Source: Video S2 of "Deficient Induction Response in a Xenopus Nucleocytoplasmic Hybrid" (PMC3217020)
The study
The authors combine eggs and sperm of two distantly related frogs, Xenopus laevis and Xenopus tropicalis, to ask how well the egg cytoplasm of one species works with the nucleus of the other. Egg nuclei are inactivated with UV light where needed, so that the embryo carries only the sperm's chromosomes.

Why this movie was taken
To compare three kinds of embryo, all made from X. laevis eggs, through early development including the period of gastrulation. Two embryos of each kind are shown, in three rows. Top: normal diploids (X. laevis egg and sperm). Middle: haploids (UV-treated X. laevis egg, X. laevis sperm). Bottom: haploid cybrids (UV-treated X. laevis egg, X. tropicalis sperm). Embryos are viewed from the vegetal side. No fluorescent marker or stain is mentioned; the embryos' own colour is seen. One image every 4 min at about 25°C, 130 frames, so roughly 8.6 h. No clock or scale bar is printed, and the starting age is not stated.

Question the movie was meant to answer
How do the timing and course of development, as seen from the vegetal side, compare among the three kinds of embryo?

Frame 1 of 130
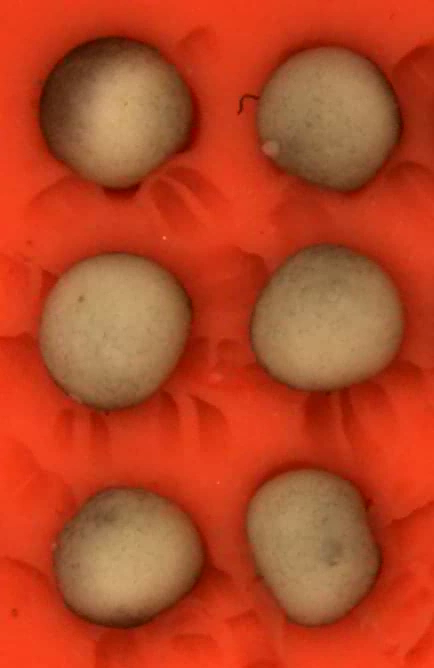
Six embryos built from X. laevis egg cytoplasm lie with their yolky vegetal halves toward us. The egg supplies the yolk, mitochondria, and maternal RNAs and proteins that drive early cleavage; the chromosomes differ between rows. Diploids carry two laevis sets, haploids a single paternal laevis set, and cybrids a single tropicalis set. The haploid row therefore controls for ploidy and UV treatment, so a defect confined to cybrids would point to a mismatch between nucleus and cytoplasm.

In normal Xenopus, maternal factors run the rapid cleavages until the mid-blastula transition, when the embryo's own genes switch on broadly. Gastrulation then begins as bottle cells constrict their apices and concentrate pigment into a blastopore lip, dorsal side first. The lip spreads into a ring that closes over the vegetal yolk, so this view can time the process.

Here all six are pre-gastrula: each shows pale, yolk-rich surface without a blastopore lip or ring, and one diploid is tilted enough to expose its pigmented animal side. No cleavage furrows or cell outlines can be made out, so they could be uncleaved or already divided into cells too small to resolve. The slightly uneven outlines and dusky patches do not yet separate the genotypes.

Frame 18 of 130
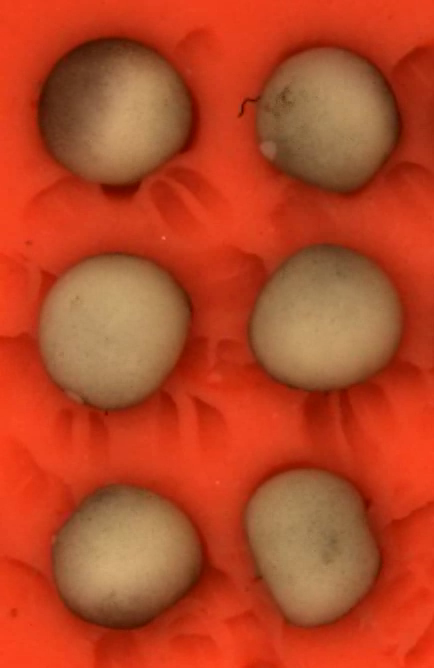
The first sign of gastrulation is probably appearing in one diploid: over the last quarter hour or so of this 68-min interval, pigment gathers into a speckled patch near one margin of its yolky surface. That fits bottle cells beginning to constrict their apices, which concentrates cortical pigment granules into a smaller area. The patch is still diffuse, with no groove, so a blastopore lip is not yet established; only its persistence and sharpening into an arc would confirm this.

The other diploid, both haploids and both cybrids show no comparable new patch. The dusky area on one cybrid was already present at the start, so it is not evidence of early gastrulation. One tilted diploid hides part of its margin, and two embryos per kind cannot yet reveal a genotype delay.

No large cleavage furrows cross any embryo during this hour, which favours finely divided late blastulae over the uncleaved eggs left open earlier.

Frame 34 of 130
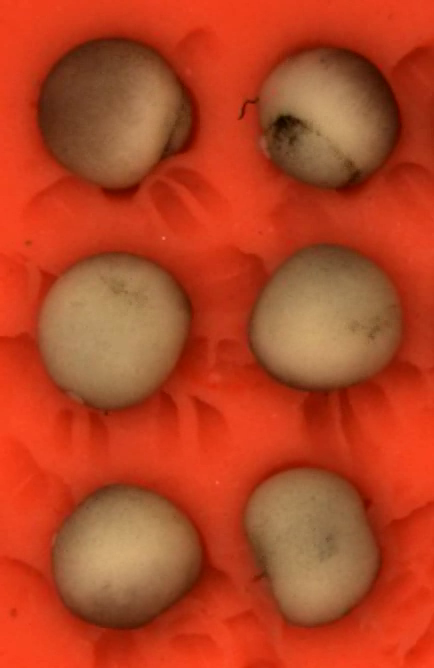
Both diploids are now gastrulating, which confirms the earlier tentative call. In one, the speckled patch condenses into a dense blastopore lip, with a pigmented line spreading from it along the yolk margin, as expected when bottle cells constrict in sequence from the dorsal side. The tilted diploid forms a notch about 15–20 min into this 64-min interval, and it deepens into a groove with marginal tissue bulging over the yolk. Involution beneath the lip and epiboly of the animal cells probably drive this, while whole-embryo rotation may help bring more pigmented surface into view.

Both haploids gain faint speckled patches only in the last 15–20 min, probably their first bottle cells, roughly an hour after the first diploid. Reduced DNA content could explain the lag: in other work, X. laevis haploids made by irradiating sperm rather than eggs also switch on zygotic genes and lengthen their cell cycles late (PMC5554259). UV treatment of the egg could still contribute here.

One cybrid shows no new pigment or groove. In the other, the concave edge darkens faintly in the last 5–10 min, which could be its first constricting cells or only shading in the existing dent. It is too early to tell whether the cybrids are delayed or arrested.

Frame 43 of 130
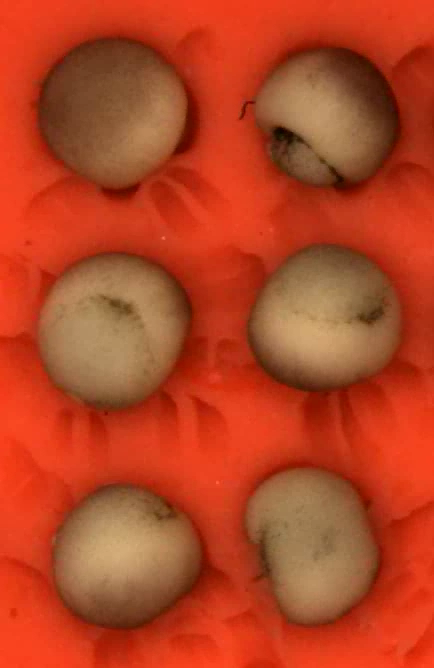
Both cybrids now appear to start gastrulation, so a tropicalis genome in laevis cytoplasm does not arrest them before this step. The dented one darkens steadily along its concave side from the start of this 36-min interval. The other gathers a faint pigment patch near its margin within about 10 min, and the patch sharpens into a small notch. These are probably bottle cells constricting, though the existing dent makes the first less certain.

The cybrids trail the haploids by only about 15–30 min, a gap too small to interpret from two embryos of each kind. In a companion animal-view movie from the same study, the haploid and cybrid are marked as starting gastrulation together, about 50 min after the diploid. The two haploid kinds may therefore share one delay, although the tropicalis genome is only about half the size of the laevis genome.

The haploids' patches condense into dense lips, and fine pigment lines extend from them along the yolk margin, confirming their earlier tentative onset. In the better-oriented diploid, the lip becomes a sharp groove as marginal tissue advances over the yolk, consistent with involution and epiboly. The other diploid's blastopore turns out of view, so its closure cannot be timed.

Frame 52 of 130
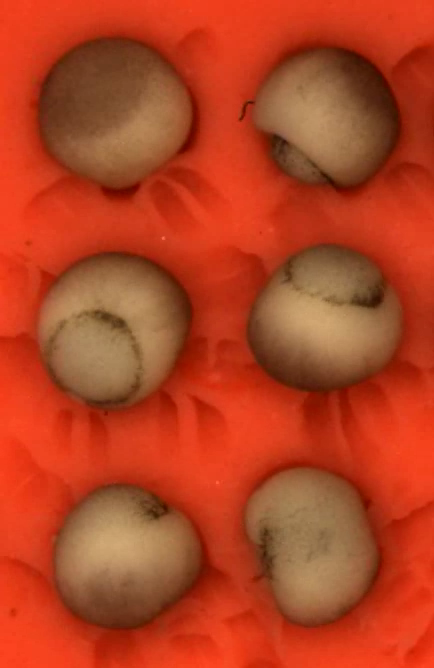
The haploids' blastopores extend from dorsal arcs into rings or near-rings. In the better-oriented haploid, pigment fills in along the lateral margins and then opposite the original lip, nearly enclosing a pale yolk plug within this 36-min interval. Bottle cells are probably constricting in dorsal-to-ventral sequence. The enclosed yolk also shrinks modestly as the lip advances, consistent with involution and epiboly. The other haploid's line thickens and curves around the yolk, though some of the shift could be whole-embryo rotation. A single laevis genome thus supports spread of the lip, only later than in diploids.

The cybrids' pigment persists and darkens, which strengthens the call that their bottle cells are constricting, including in the dented embryo. Yet it remains local and ragged, with no continuous line around the yolk. They may simply be at an earlier stage, or spread may be impaired.

In the diploid whose blastopore is visible, marginal tissue covers more yolk and the dense lip pigment becomes less exposed, probably as bottle cells move inward. In the tilted diploid, the soft shading across the animal side becomes a dark sector with a crisp curved edge. This is probably the thin blastocoel roof, dark where a cavity lies beneath it and paler where involuted mesendoderm already backs it.

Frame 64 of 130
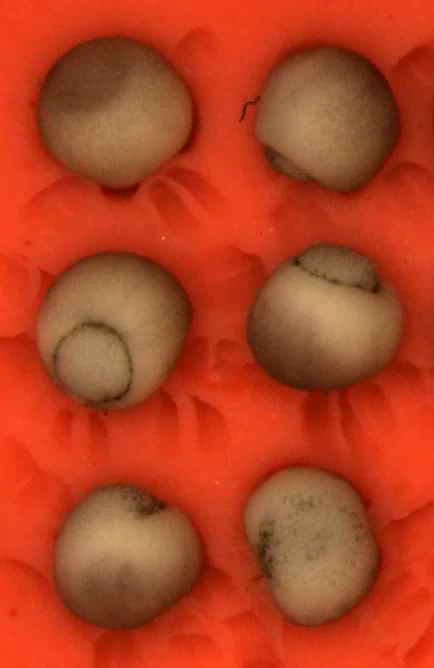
The haploids are now closing their blastopores, while the cybrids have not yet organised one. In the better-oriented haploid, the ragged pigment band becomes a thin, smooth ring that tightens from all sides over these 48 min, leaving a smaller yolk plug. The other haploid's lip also sharpens and covers more yolk. Involution, epiboly and convergence of the marginal zone probably drive this, as bottle cells move inward. The visible diploid stays ahead, with only a small portion of yolk still in view.

In the tilted diploid, the edge of the dark animal sector advances while the surface just ahead of it moves much less. This favours a sheet moving beneath the roof over rotation alone. In Xenopus, mesendoderm spreads across the underside of the blastocoel roof as a closing mantle (PMC11360141), and that is probably what shows through here.

Both cybrids keep diffuse, ragged patches. In the dented one, dark speckles appear across the yolky surface and near the opposite margin from about midway, without joining into a line. These could be scattered constricting cells, or pigment disturbed in unhealthy ones. The cybrids have now had nearly two hours since onset, whereas the better-oriented haploid took about 90 min to form a near-ring. This weakens simple late onset and favours slowed or impaired lip spread, possibly from nucleus–cytoplasm mismatch.

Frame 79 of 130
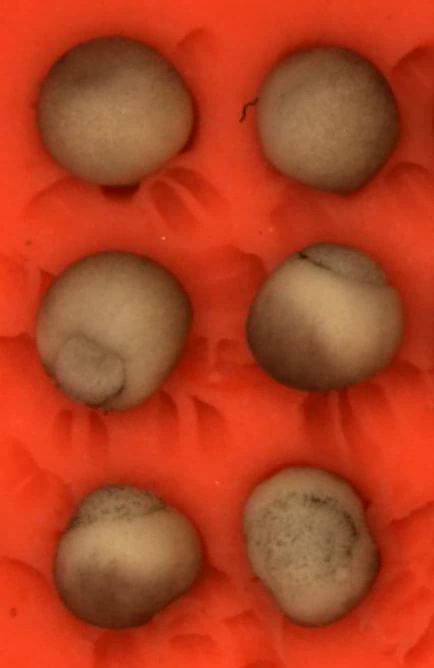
Both cybrids now lose pigment from the site where gastrulation began and gather it on the opposite side. In one, over the second half of this hour, the dense patch breaks into speckles and a boundary extends across the embryo, dividing smooth marginal tissue from speckled yolk; fresh pigment collects at the far end of that boundary. In the dented cybrid, the original patch disperses while an arc forms near the opposite margin. The first bottle cells may be relaxing their apices or moving inward as later ones constrict, so part of a lip does form, slowly and raggedly. Poor coordination or declining cell health could also scatter pigment. Almost three hours after onset, neither yolk mass is visibly closing down.

The better-oriented haploid's yolk plug shrinks further as its ring pigment fades, first dorsally, probably because bottle cells are internalised. The plug remains broad and bulging, so closure is slow. The visible diploid's remaining yolk disappears within about 40 min, consistent with closure, though only its edge was in view. In the tilted diploid, the dark sector keeps retreating toward the animal side, probably as the mesendoderm mantle covers more of the roof.

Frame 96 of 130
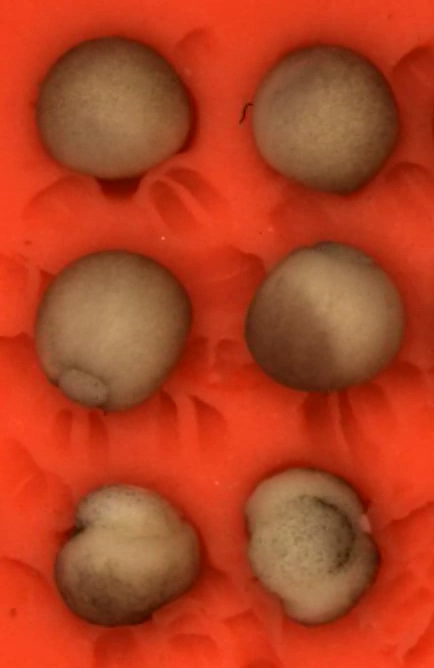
The haploids continue to close their blastopores, while the cybrids deform without enclosing their yolk. In the better-oriented haploid, the yolk plug shrinks over these 68 min to about three quarters of its former length and little more than half its breadth, probably as convergence of the marginal zone tightens the ring and the yolk moves inside; foreshortening near the embryo's edge exaggerates the loss. The other haploid's plug retreats to the edge of view. A single laevis genome can therefore carry closure far, though later than in diploids.

The tilted diploid's dark sector disappears within the first 50 min or so, probably because the mesendoderm mantle now backs all of the visible roof. In one haploid, a similar sector has only now gained a crisp edge and still covers much of the animal side, so its internal migration seems to lag too.

In the notched cybrid, the original lip pigment and its boundary fade within the first half hour, while the pigment at the opposite end condenses into a new, deep notch and dark mottling spreads over the animal side. The dented cybrid likewise condenses a broad crescent opposite its first patch, and its flanks pinch in around still-exposed yolk. Apical constriction probably still acts at these second sites, but without coordinated involution or convergence; deteriorating tissue could also contribute.

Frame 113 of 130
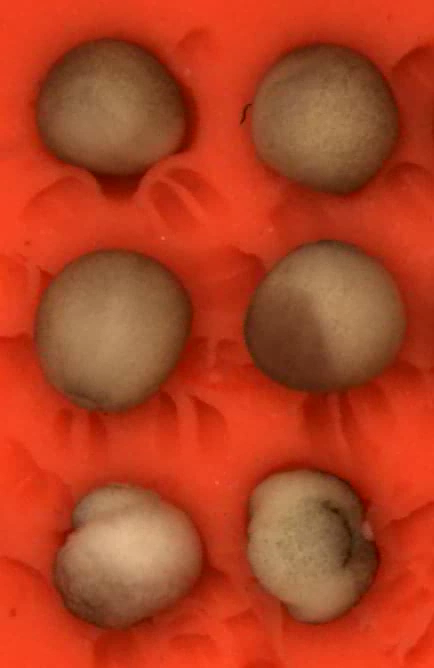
The haploids are finishing blastopore closure, while one cybrid suddenly changes shape. In the better-oriented haploid, the yolk plug narrows over these 68 min from a broad oval to a slit near the embryo's edge, as expected if marginal convergence is drawing the ring shut, though rotation probably foreshortens it. The other haploid's plug is now barely visible. The edge of its dark animal sector sharpens but hardly advances, so mesendoderm seems to have left much of the blastocoel roof unbacked, unlike in the tilted diploid.

The notched cybrid stays nearly static for about 40 min. A pale area then appears beside its pigmented side and balloons within about 25 min into a smooth dome that overhangs the crease and notch, enlarging the whole embryo's outline by about a tenth. Fluid probably swells the blastocoel beneath a stretching, thinning roof, which would dilute surface pigment; failing tissue integrity could also contribute. This is not blastopore closure. The dented cybrid's crescent tightens into a fold, yet much yolk remains exposed.

The tilted diploid flattens along one side in the first half hour, and its outline shrinks by about a tenth. It could be turning or beginning to elongate out of view. The other diploid shows no clear change.

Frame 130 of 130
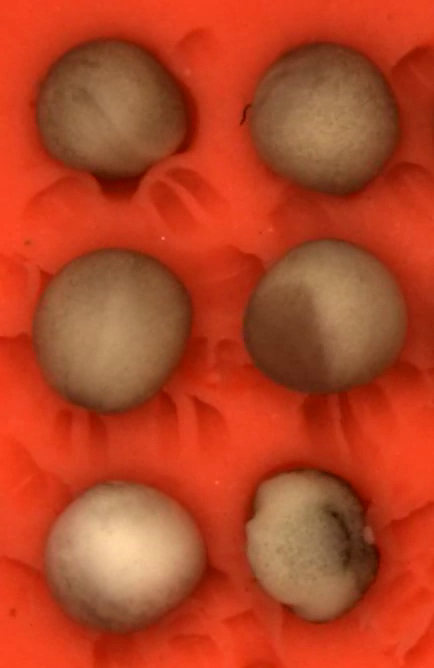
The most advanced diploid is probably entering neurulation, while neither cybrid has completed gastrulation. Over the second half of this 68-min interval, a faint dark line and a paler band sharpen across the tilted diploid's smooth surface. They fit the midline of an early neural plate above the notochord, although no raised neural folds are visible. The better-oriented haploid's last slit disappears at the embryo's edge, through closure or rotation, and only a vague pale streak crosses its surface. The other haploid keeps its crisp dark sector, so its roof is still incompletely backed by mesendoderm, nearly three hours after the tilted diploid's sector vanished.

The notched cybrid swells until its crease and notch vanish within about 24 min, then goes on expanding slowly as a smooth, pale sphere, with an outline about a third larger than before inflation began. This strengthens the case for fluid inflating the blastocoel under a thinned roof, and the roundness is not recovery. The dented cybrid keeps its pigmented fold and exposed yolk more than six hours after onset. Because the haploids closed or nearly closed their blastopores, haploidy and UV treatment alone do not explain this failure; nucleus–cytoplasm incompatibility is more likely, though only two cybrids are shown.

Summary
Maternal stores in the laevis egg carry each embryo through cleavage. In normal Xenopus, gastrulation then depends on embryonic genes: bottle cells constrict and mark the blastopore lip, while involution, epiboly and convergence draw tissue over the yolk. All six embryos start without a lip. Bottle-cell pigment gathers in one diploid by about 1 h, and both diploids have lips by 2.2 h. The haploids begin at about 1.9 h and the cybrids, less certainly, at 2.2–2.4 h. The visible diploid's yolk disappears by about 4.9 h. In the tilted diploid, a dark animal sector, probably blastocoel roof not yet backed by mesendoderm, shrinks from about 3 h and is gone by about 6 h; a probable neural midline appears there by 8.6 h. The better-oriented haploid forms a near-ring by 3.4 h and a tight ring by 4.2 h, and its plug narrows to a slit by 7.5 h, while the other haploid still shows a dark sector at the end. In both cybrids, pigment fades from its first site after about 4.5 h and gathers on the opposite side, and neither closes in an orderly way. One balloons from about 7 h into a pale sphere; the other still exposes yolk at the end.

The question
The movie answers partly: the course is clear, the causes are not. Diploids gastrulate first. Haploids start roughly an hour later (frame 34) but follow the same course, forming rings (frame 64) and nearly or fully closing (frames 96–130). Cybrids start only 15–30 min after haploids (frames 34–43), and a companion animal-view movie marks haploid and cybrid onset together, about 50 min after the diploid. The cybrids' main difference is therefore not late onset but failure to organise involution and closure (frames 64–130). Since haploids share the UV treatment and single chromosome set, these alone do not explain the failure, and nucleus–cytoplasm incompatibility is likely. Only two embryos per kind are shown, several blastopores turn out of view, and cleavage timing cannot be read.

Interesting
1. Haploids and cybrids both start about an hour or more after diploids, although the tropicalis genome is only about half the size of the laevis genome. Having a single chromosome set may matter more than total DNA, or egg irradiation may add to the delay. X. laevis haploids made by irradiating sperm also reach the mid-blastula transition late (PMC5554259). Confidence is high for the lag behind diploids and low for the cause. Test by timing zygotic transcription and onset in many embryos of varied ploidy, genome size and UV treatment.

2. Both cybrids lose pigment at the original lip and concentrate it opposite, yet neither closes. Apical constriction may be separable from involution and convergence. In normal and ventralized embryos, convergent thickening of the marginal zone generates force that closes the blastopore (PMC5896886), so this step may be weak in cybrids, or marginal patterning may be faulty. Confidence is moderate to high for the switch of side and low for the cause. Test with brachyury, goosecoid and chordin in situ hybridisation, and with convergence force and extension in marginal-zone explants.

3. The tilted diploid's dark sector retreats under a surface that moves far less, its edge covering about half an embryo diameter in 2.7 h. For an embryo 1.2–1.3 mm across, an assumed size, that is roughly 230 µm/h, close to the 236–237 µm/h of ring-shaped mesendoderm explants (PMC11360141). One haploid keeps its sector despite near-closure, so roof migration and blastopore closure may come apart. Confidence is moderate. Test with sections or labelled mesendoderm.

4. The notched cybrid swells by about a third in outline and pales in about an hour and a half, erasing its notch. Blastocoel fluid may stretch a roof left unsupported by failed mesendoderm movement, although tissue failure could contribute. Confidence is low to moderate. Test with sections, puncture, ouabain to block ion-driven fluid entry, and cell-death staining.

